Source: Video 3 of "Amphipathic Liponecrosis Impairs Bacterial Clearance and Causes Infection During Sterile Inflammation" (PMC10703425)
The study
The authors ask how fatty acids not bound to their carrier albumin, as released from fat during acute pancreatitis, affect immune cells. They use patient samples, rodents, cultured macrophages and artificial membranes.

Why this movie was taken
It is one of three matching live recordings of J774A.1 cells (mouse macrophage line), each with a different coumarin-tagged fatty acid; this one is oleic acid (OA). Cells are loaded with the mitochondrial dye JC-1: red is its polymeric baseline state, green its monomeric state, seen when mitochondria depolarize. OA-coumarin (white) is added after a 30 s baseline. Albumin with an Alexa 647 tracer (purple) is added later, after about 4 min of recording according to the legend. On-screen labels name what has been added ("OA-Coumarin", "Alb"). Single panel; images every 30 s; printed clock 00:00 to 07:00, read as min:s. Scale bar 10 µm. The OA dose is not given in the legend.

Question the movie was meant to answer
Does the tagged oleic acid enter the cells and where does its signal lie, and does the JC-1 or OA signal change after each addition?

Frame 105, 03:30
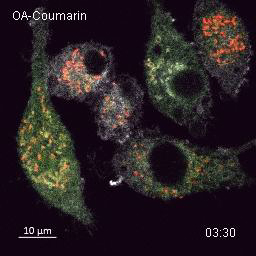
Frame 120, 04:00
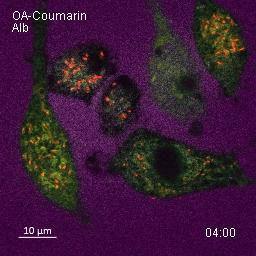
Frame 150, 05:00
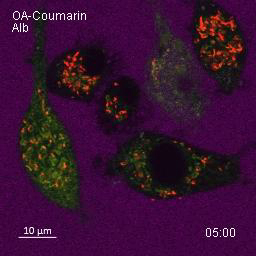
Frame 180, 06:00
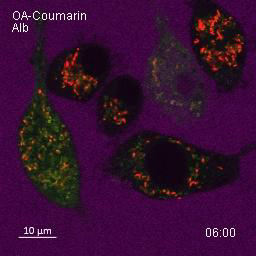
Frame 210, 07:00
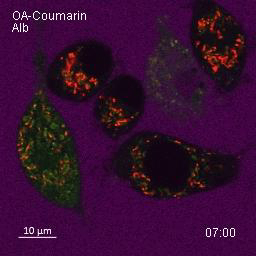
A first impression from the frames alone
Albumin fills the cytoplasm first and the nucleus over minutes, suggesting two barriers. Frames: at 04:00, the first image with albumin, a haze resembling the tracer already lies in the cytoplasm while the nuclear area has little. Nuclear signal then climbs to about three quarters of the medium level by 07:00. Established knowledge: albumin is near the size at which passive passage through nuclear pores becomes slow. Inference: the surface membrane may have been open to a protein of this size by the time albumin arrived, while the nuclear envelope stayed intact and slowed entry. The lesion would then belong to the OA phase. The cell keeps its outline and does not balloon, unlike classic swelling necrosis. Focus drift and medium above a thin cell could add to the signal.

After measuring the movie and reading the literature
Albumin enters one cell, nucleus filling last
In one of six macrophages given oleic acid, the blood protein albumin appears to enter the cytoplasm by the first image after it was added and to fill the nucleus evenly over the next two to three minutes, while the five other cells stay closed.

No z-stack, impermeant dye or second tracer size is available, so the cause of the leak, the moment of opening and the health of the nuclear envelope cannot be tested here. What follows concerns one cell of six and one nucleus.

Once albumin arrives, five macrophages stand out as dark shapes against purple medium. The sixth takes on the medium's colour. At 04:00 its nucleus is a dark disc at 0.19 of medium in a cytoplasm reading 0.68. The disc then brightens evenly, core and outer part alike, to about 0.7 by 06:30, with a half-time near 54 s from only six points. The colour is the tracer's, because red and blue rise as green falls. An intact neighbour's nucleus ends near 0.01. Noise or general blur would not do this.

The cytoplasmic side is weaker. White coumarin shares its colour channels. If this cell lost coumarin as its neighbours did, cytoplasm leads nucleus at 04:00 and 04:30; if it kept 90% at 04:00 and 37% at 04:30, the lead disappears. Corrected values also suggest the cytoplasm was still filling at 04:00. Fine contrast fell more in this cell than in a neighbour, which may mean lost structure or some defocus. Two-step filling is therefore the best reading, at about 60%.

The first reader placed the lesion in the oleic acid phase. That is not shown. Albumin was added at 210 s and first imaged at 240 s, so opening during or just after addition is equally possible. Another cell became greener and stayed closed. Nor is the envelope shown to be intact: 70 kDa dextran stays out of healthy nuclei in detergent-opened HeLa cells, although albumin is more compact and labelled fragments could contribute.

Repeats are few. One of seven cells leaks in the linoleic acid movie, without a visible nucleus. None of about eight palmitic acid cells leaks, but neither do about fifteen cells in two ATP-sensor movies with linoleic or oleic acid. No claim about fatty acid type follows.

The paper averages coumarin and JC-1 in Figure 2 and Supplementary figure 6 and reports trypan blue and enzyme leak after one to four hours in Figure 3. Its movie page shows only opening stills. I found no mention of albumin entry. This is a small addition: a single live example of known necrotic permeabilisation, with a plausible nuclear delay. An impermeant DNA dye from time zero and z-stacks would settle timing and geometry.

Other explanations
1. Defocus, or medium above a flattening cell: about 15%. For: single plane, contrast falls more than in a neighbour. Against: neighbours stay dark; the nucleus rises inside its own edge while the ring does not.
2. One-step filling of both compartments, with the early cytoplasmic haze being coumarin: about 20%. For: not unmixable, and sufficient if at least 90% of coumarin stayed at 04:00 and 37% at 04:30. Against: neighbours kept less.
3. Free dye or labelled fragments rather than whole albumin: about 20% as a contributor. For: about one minute is fast for a 66 kDa protein. Against: free dye should cross nuclear pores in seconds (established knowledge). Untested.
4. Endocytosis: under 3%. Filling is diffuse; Video 9 uptake appears as discrete vesicles over tens of minutes.
5. Opening triggered by the albumin addition itself: not excluded, and about as likely as opening before it. Against it as sufficient: about 8 of 8 PA cells given albumin stayed closed.

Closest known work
Nearest opened: PMC11020410. In digitonin-opened HeLa cells 10-40 kDa dextrans enter intact nuclei only partly and 70 kDa dextran stays out. Same: opened surface membrane, nucleus as second barrier. Differs: detergent and dextran (albumin is more compact than 70 kDa dextran). Left as new: a live example, in one fatty-acid-treated macrophage, with labelled albumin.
PMC10703425 (source, passages and figures opened): trypan blue with LA and OA, LDH leak with LA; no live albumin entry found.
PMC5680231 (passages opened): oleate-protein complexes permeabilise MCF7 cells in time-lapse; no nuclear filling by a protein tracer in passages read.
PMC9437005 (passages opened): simulation; soft 40-60 kDa threshold and slow passage of larger proteins.
PMC9045865 (passages opened): LA depolarises endothelial mitochondria; no albumin entry in passages read.
PMC5206745, PMC10657445 (not opened, openings only): calpain cleavage of nucleoporins; NINJ1 in necrosis.

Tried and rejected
Colour unmixing: underdetermined, bounds only. First medium patch overlapped the printed label and another was badly placed; replaced by a patch near the cell. Coumarin-pattern regression: not discriminating. Minimum-blue test of neighbours at 06:30: invalid, since it returned values below zero for every cell including the leaky one; not used. Left-edge profile: cell edge fades after albumin and gives no clear area measure. Depolarisation as predictor: not upheld. Dark-region segmentation of other movies merges touching cells, so cell counts were made by eye with its help. Nine searches of titles and abstracts found no live protein tracer filling cytoplasm then nucleus in fatty-acid injury; absence is limited by that scope.

